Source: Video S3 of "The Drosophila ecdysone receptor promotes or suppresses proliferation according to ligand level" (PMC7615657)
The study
The authors vary the level of the steroid hormone 20-hydroxy-ecdysone (20E) and remove its receptor, EcR, in Drosophila wing imaginal discs (wing precursors), and measure growth, proliferation and gene expression.

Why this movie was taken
It compares explanted mid third-instar wing discs, live in culture medium, with and without EcR. The three rows (A, B, C) appear to be three conditions: discs with EcR in 0 nM 20E, discs with EcR in 20 nM 20E, and EcR-null discs without added 20E. The caption does not say which row is which. Red is most likely His2AV-mRFP, a histone label marking nuclei and chromosomes. Left: the imaged field; right: the same disc cropped to a region of interest, where blue dots appear to mark manually tracked mitoses. Frames are spinning-disk maximum projections (60x objective), 5 min apart; the clock runs from 00:00 to 10:00 (h:min). Scale bar length not stated.

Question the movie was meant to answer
How does the number of dividing cells in each disc change over time in culture, and does it differ between the three conditions?

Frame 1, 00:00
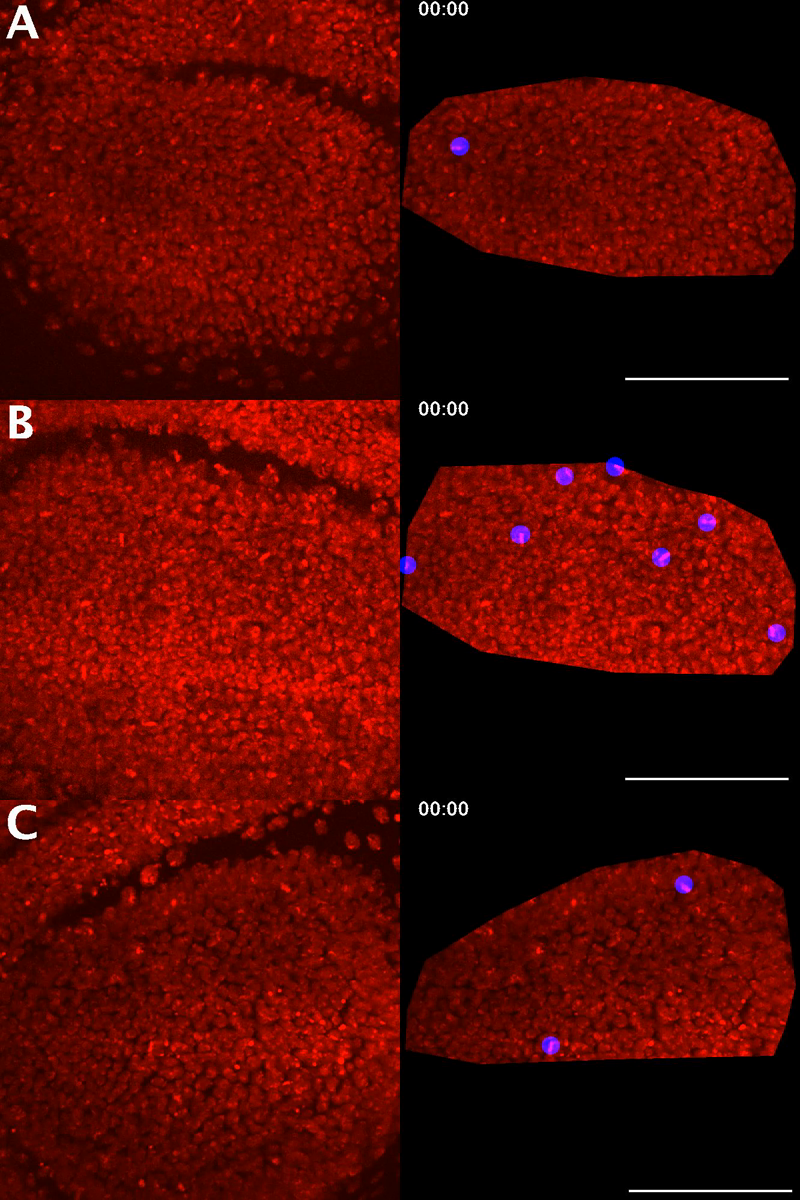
Each disc is an epithelial sac whose wing pouch is a densely packed pseudostratified sheet, seen here as crowded histone-labelled nuclei. A dark fold separates the pouch from neighbouring tissue, and the larger, scattered nuclei in the gaps probably belong to the thin peripodial layer. In this kind of epithelium, nuclei are known to move to the apical surface to divide, and divisions are scattered and unsynchronised through mid third instar. As chromosomes condense, His2AV-mRFP concentrates into compact bright figures, which the trackers mark.

20E enters cells and binds EcR, which pairs with Ultraspiracle on DNA. Without hormone, EcR can repress its targets; with hormone, that repression lifts and activation can follow. The experiment therefore separates two needs. If growth requires activation by EcR, null discs should falter as hormone-starved discs do. If 20E mainly lifts repression, null discs should keep dividing without it.

At the start all three pouches look intact and are in cycle, with one marked mitosis in A, seven in B and two in C. Mitosis is brief, so these snapshots catch few cells. B may already be dividing more, but one time point cannot separate a hormone or genotype effect from chance or differences between discs.

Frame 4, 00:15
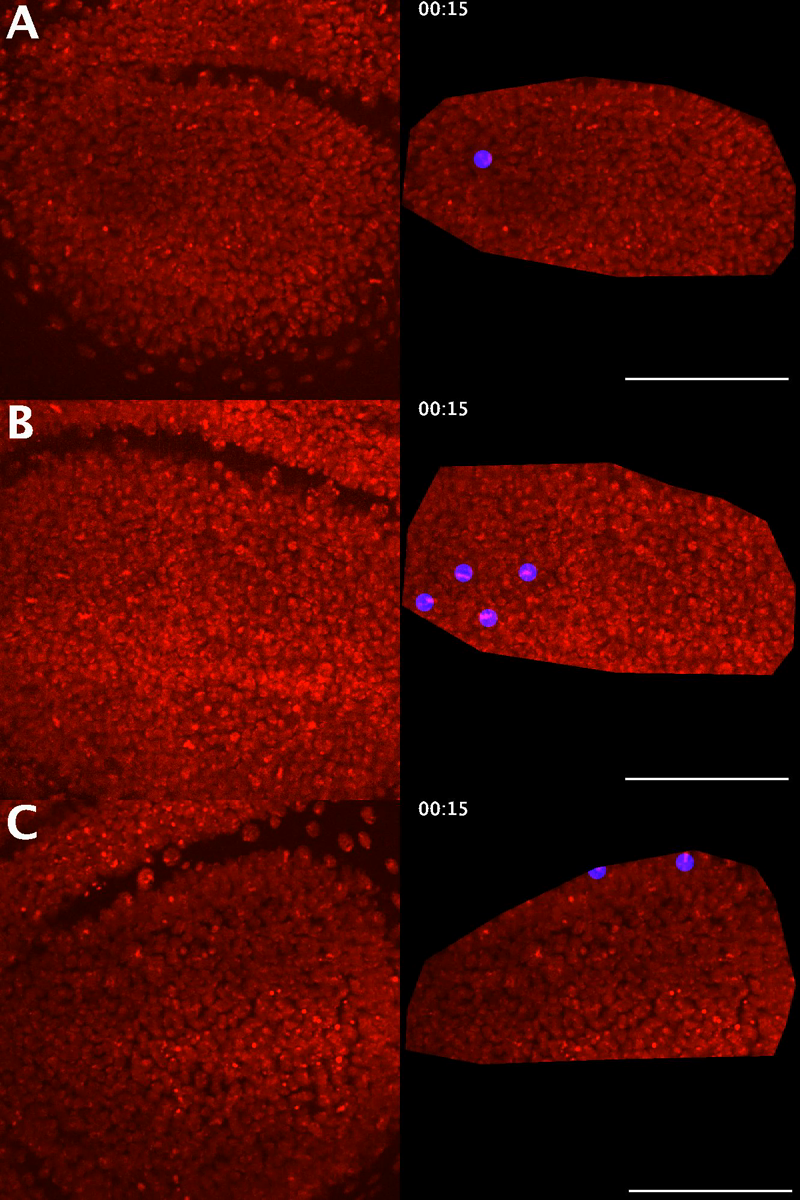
Cells in all three pouches continue to enter mitosis, and new cells divide each time rather than the same ones lingering. The marked chromosome figures are compact bars, which fit metaphase or anaphase plates seen edge-on, with spindles lying in the plane of the sheet. Each mark lasts a single time point, so it probably logs one division once.

No divisions are marked at 00:05. At 00:10 there are two in A and two side by side in C (neighbouring cells, or possibly separating sister chromatids); at 00:15 there are one in A, four grouped toward one end of the pouch in B, and two in C. After the first frame the totals are therefore three, four and four, which weakens the earlier hint that B divides more.

These cells probably committed to division before or around explantation. EcR acts through transcription, so fifteen minutes is likely too short for hormone loss to deplete cell-cycle proteins.

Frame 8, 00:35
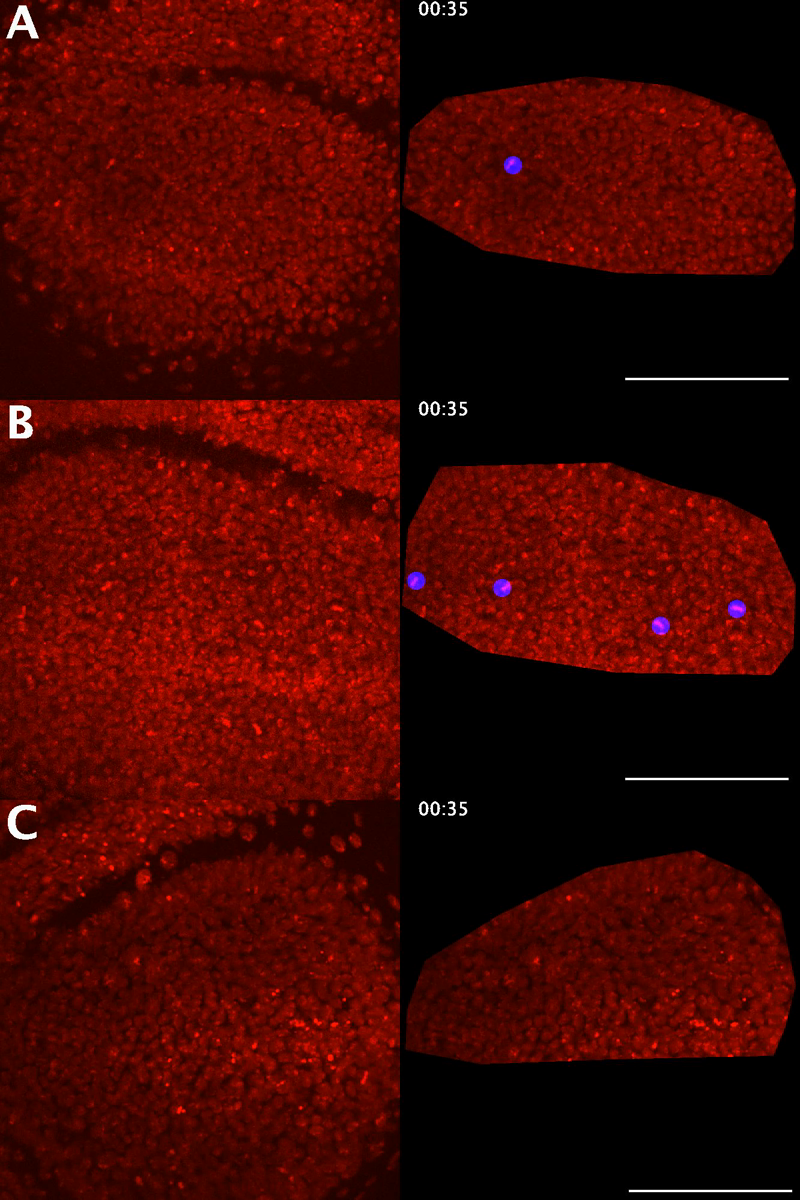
Cells in B are now dividing more often than those in A or C. From 00:20 to 00:35 the marks number 2, 1, 1 and 1 in A, 1, 5, 4 and 4 in B, and 0, 1, 0 and 0 in C. That is five, fourteen and one, so the hint that B leads, which I had discounted, regains support. B's plates shift from one end of the pouch at 00:15 to scattered positions by 00:35, so its divisions do not come from one fixed proliferative patch. The adjacent pair at 00:30 may be neighbours cycling in near synchrony, as reported in other wing discs.

B could be receiving 20E, or lacking EcR and its repression. My argument that fifteen minutes is too short covers only hormone withdrawal: null cells lost EcR before culture, and time before the clock started is unknown. Differences in disc age or handling also remain possible. C's low count is too brief to call arrest, since its nuclei and tissue look intact.

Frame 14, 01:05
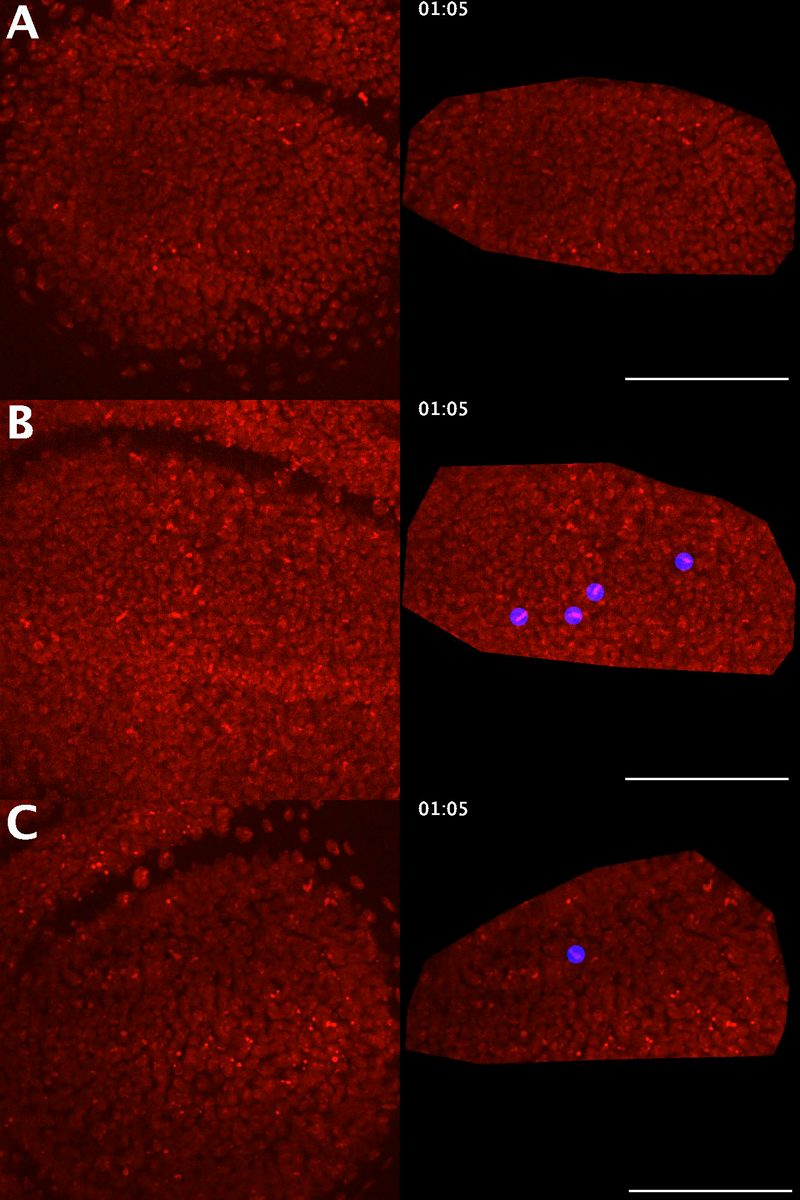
Cells in C have resumed entering mitosis, so its earlier lull was a chance gap and not arrest. After one or none per time point, five are marked at 01:00, two of them close together, then one at 01:05. B dips to zero at 01:00 and returns to four, so single-time-point counts mean little when divisions are sparse. Over 00:40 to 01:05 the marks total six in A, seventeen in B and eight in C. Since the start they total about 15, 42 and 15: B's lead is sustained, while A and C match.

In wing cells, mitotic entry depends on String (Cdc25), a short-lived phosphatase controlled by transcription. EcR-dependent signals could therefore alter division within an hour or so, but no row shows a clear decline yet.

I called C's nuclei intact, but its many small, bright, unmarked specks could include condensed dying nuclei; A has a few too.

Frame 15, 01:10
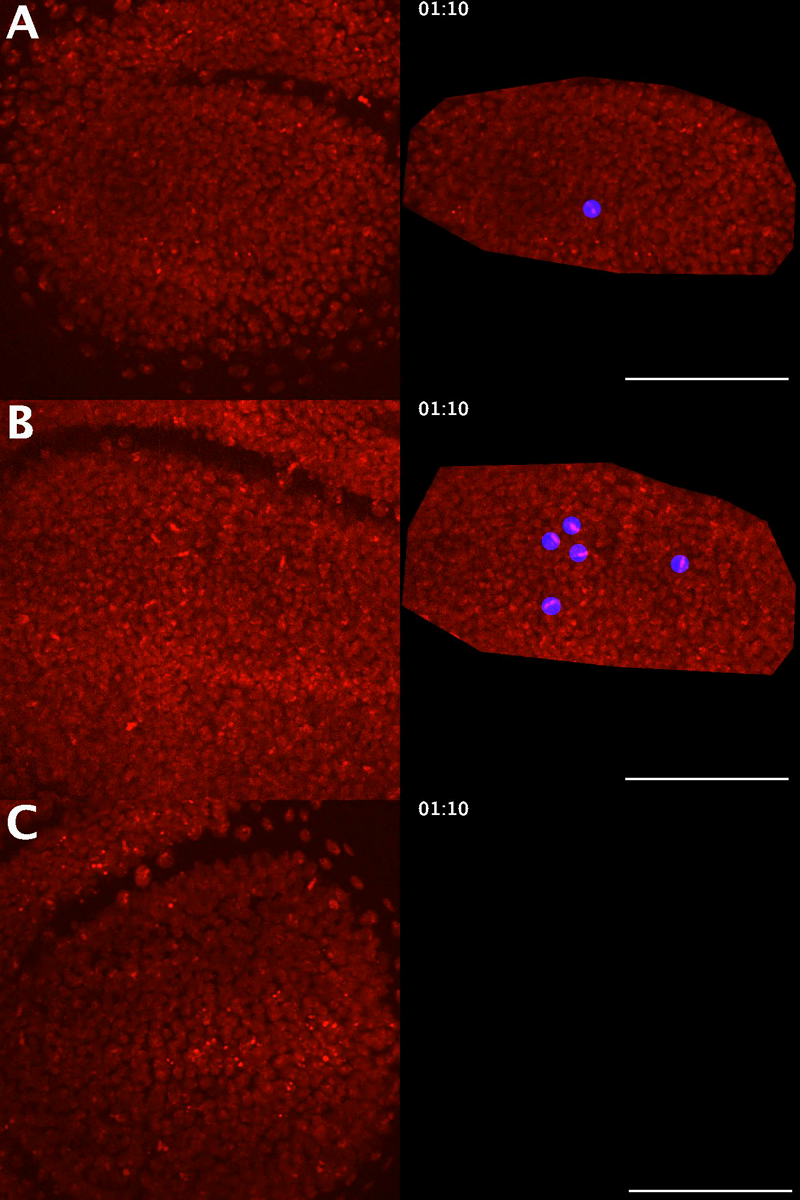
Cells in B keep entering mitosis faster than those in A: five are marked in B, three of them close together in the pouch, against one in A. Running totals are now about 16 and 47. Three neighbours dividing at once could reflect local near-synchrony or chance. The rest of B's pouch still divides sparsely, so this is no coordinated wave.

C cannot be scored here. Its cropped view is blank, while the full field still shows a continuous epithelium with the fold and peripodial nuclei in place, so the missing marks are a gap in the record and not a halt in division. C's small bright specks are still concentrated in the same part of the pouch. That persistence fits condensed dying nuclei or debris better than brief mitoses, though the histone label alone cannot settle it.

One mark in B sits almost where one sat at 01:05, so my claim that each mark lasts a single time point may not always hold: a slow mitosis could be marked twice.

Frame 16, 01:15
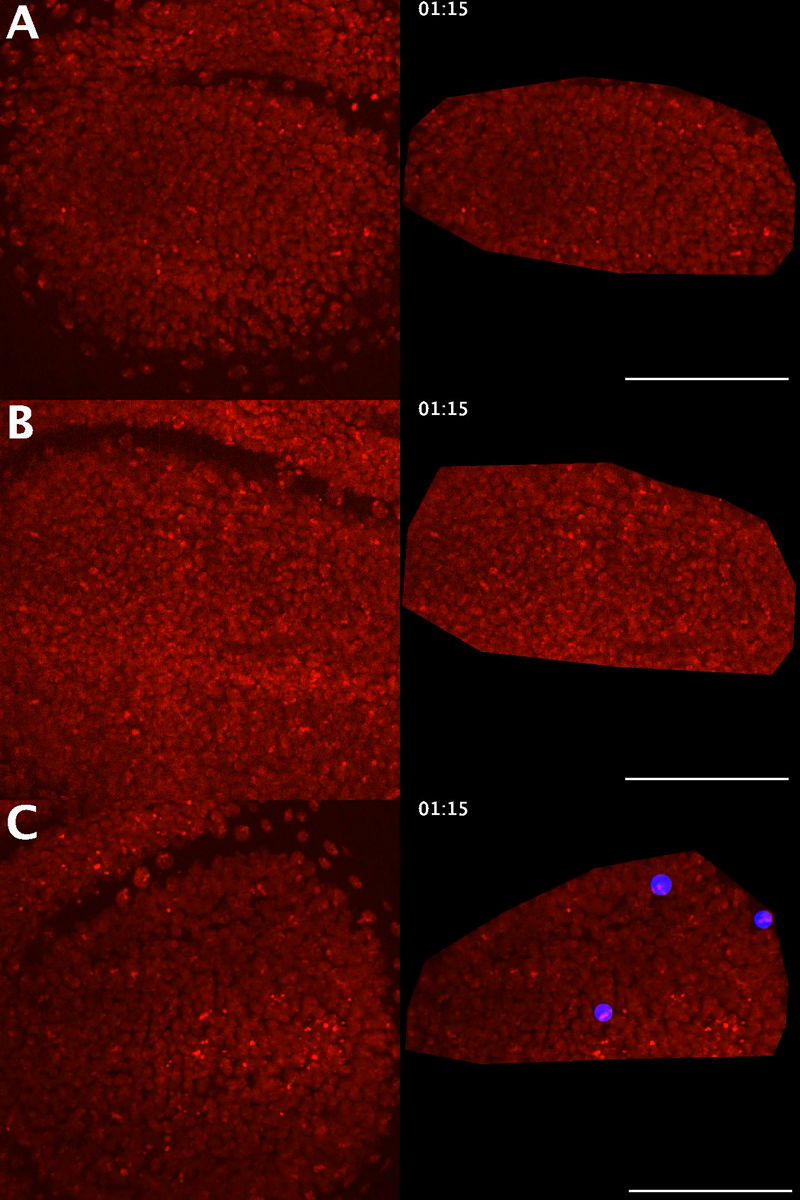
The cells that were dividing in B have left metaphase within five minutes: all five plates marked at 01:10 are gone from the pouch, several replaced by pairs of small bright bodies that fit separated sister chromosome sets, and no new plates are marked. That fast turnover supports one mark per division in most cases. Near A's fold, outside the scored region, one bright chromosome bar is likewise replaced by two compact bodies a short distance apart.

B's empty time point is its fourth in sixteen. At about three divisions per time point, chance alone predicts about one, so B's cells probably enter mitosis in small bursts and not at an even rate. A small focus shift away from the apical surface, where mitotic cells sit, could also hide plates. A has none either.

C's cells are still entering mitosis, with three marked: two near the pouch margin and one beside the speck cluster. The specks remain in place and unmarked, so they still fit dying nuclei or debris better. Running totals are about 16, 47 and 18, with C missing one time point: B still leads, while A and C remain similar.

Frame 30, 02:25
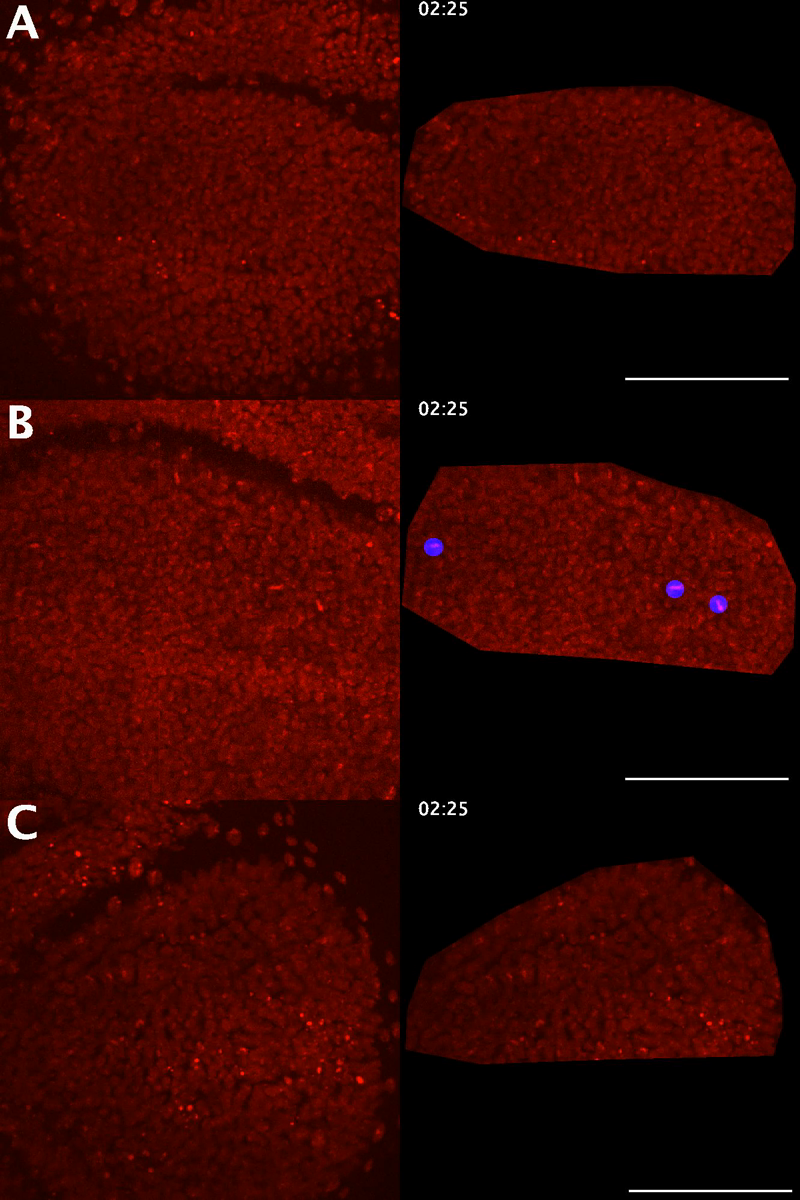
Cells in B still divide faster than those in A or C, but in bursts. From 01:20 to 02:25 the marks total 13 in A, 39 in B and 10 in C. These rates match the earlier ones, so no row shows a sustained decline, although A has no mark after 02:10. Eight plates appear in B at 01:25, seven packed toward one end of the pouch, and six at 01:40, three near that end. C never has more than three at once.

No row has a mark at 02:15, but B has three again by 02:25, so that gap is not an arrest. B's cluster probably reflects local near-synchrony, with neighbours dividing together, so its divisions are not evenly scattered.

One fast row and two slow ones is not the simple derepression pattern, in which null and 20E-treated discs should both divide well. Differences between discs or a slow response could mask it. C's specks persist unmarked, again arguing against mitoses.

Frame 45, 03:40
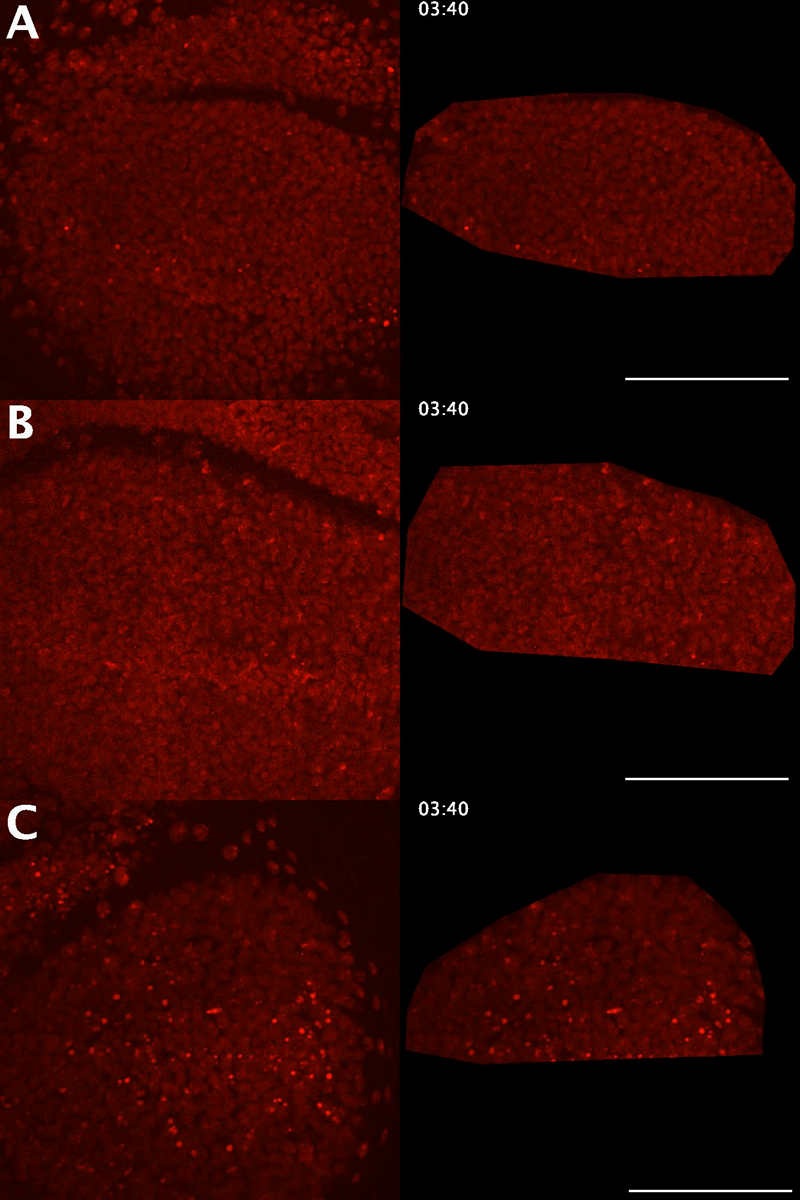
Far fewer cells are now entering mitosis in all three pouches. From 02:30 to 03:40 the marks total three in A, 15 in B and two in C, against 13, 39 and 10 in the similar span before. B's fall comes late: it has 14 marks by 03:10, four of them together at 02:35, and only one after. A's cells have not quite stopped, with two dividing at 02:45 and one at 03:25.

The timing fits cells committed before explantation finishing division while fewer follow them, perhaps as String or its upstream growth signals run down. Hormone loss could do this in a 0 nM disc. A drop in all three, including any row that receives 20E, also points to shared culture or imaging stress, and wing discs in standard media are known to lose most mitoses within hours (PMC4159298). One cell in C, marked at 03:35, still has its plate at 03:40, having condensed its chromosomes by 03:25, so mitosis itself can last well over five minutes here.

C's bright round specks have roughly doubled since 02:25 and spread through the pouch away from the fold, strengthening the reading of dying nuclei. Death alone cannot explain the drop, because A and B lose mitoses without a comparable rise.

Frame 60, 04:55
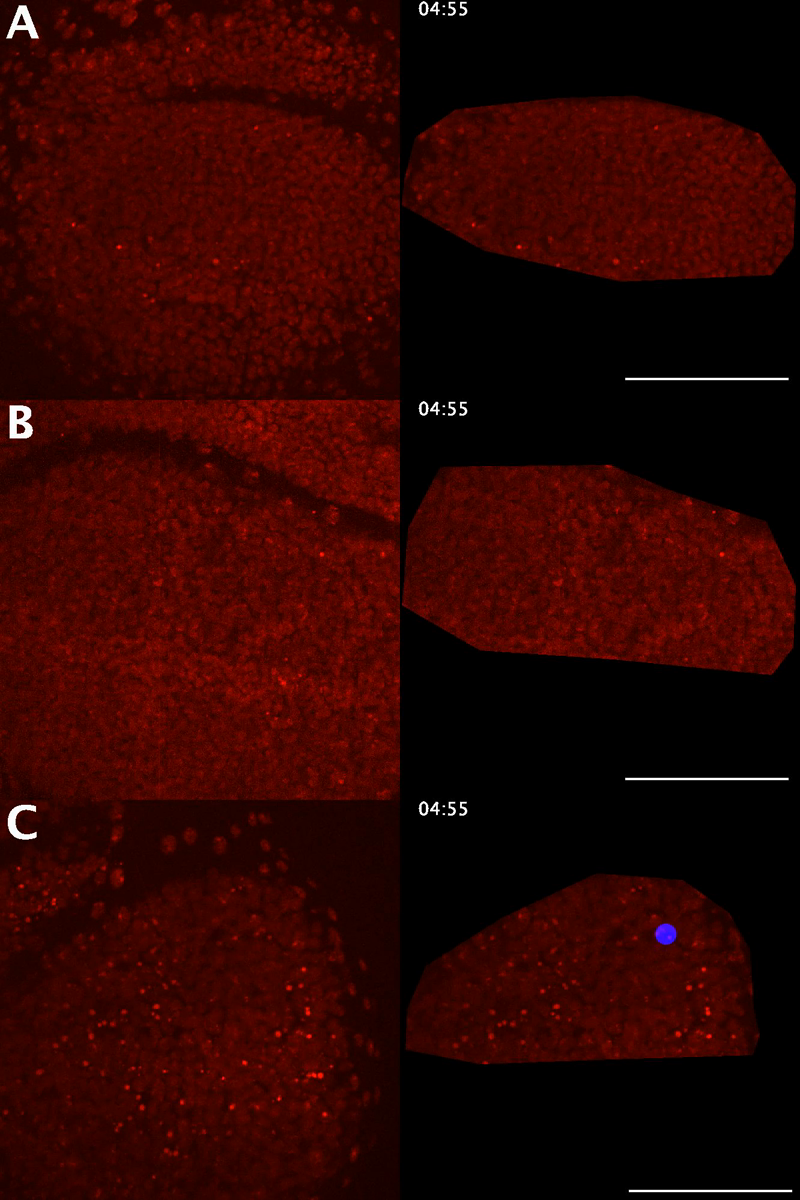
Cells in A have stopped entering mitosis, and those in B and C divide only rarely. From 03:45 to 04:55 A has no marks, B has seven and C five. B's slowdown deepens inside this interval: six of its marks come by 04:10 and only one after, at 04:45, while four of C's come from 04:20 on. B has lost its early lead, but with counts this small I would not yet call C faster.

A and B keep densely packed interphase nuclei across the pouch and an intact fold, so their cells are probably held before mitosis, perhaps in G2 with too little String, rather than being lost. The histone label cannot distinguish G1 from G2. C's continuing divisions could reflect supplied 20E or loss of EcR repression, though a shared culture stress still fits the low rates everywhere.

C's round specks persist without a further rise, so death there is not accelerating. The plate that stood among them at 03:40 is replaced by two bodies at 03:45, so that cell completed mitosis in the middle of them.

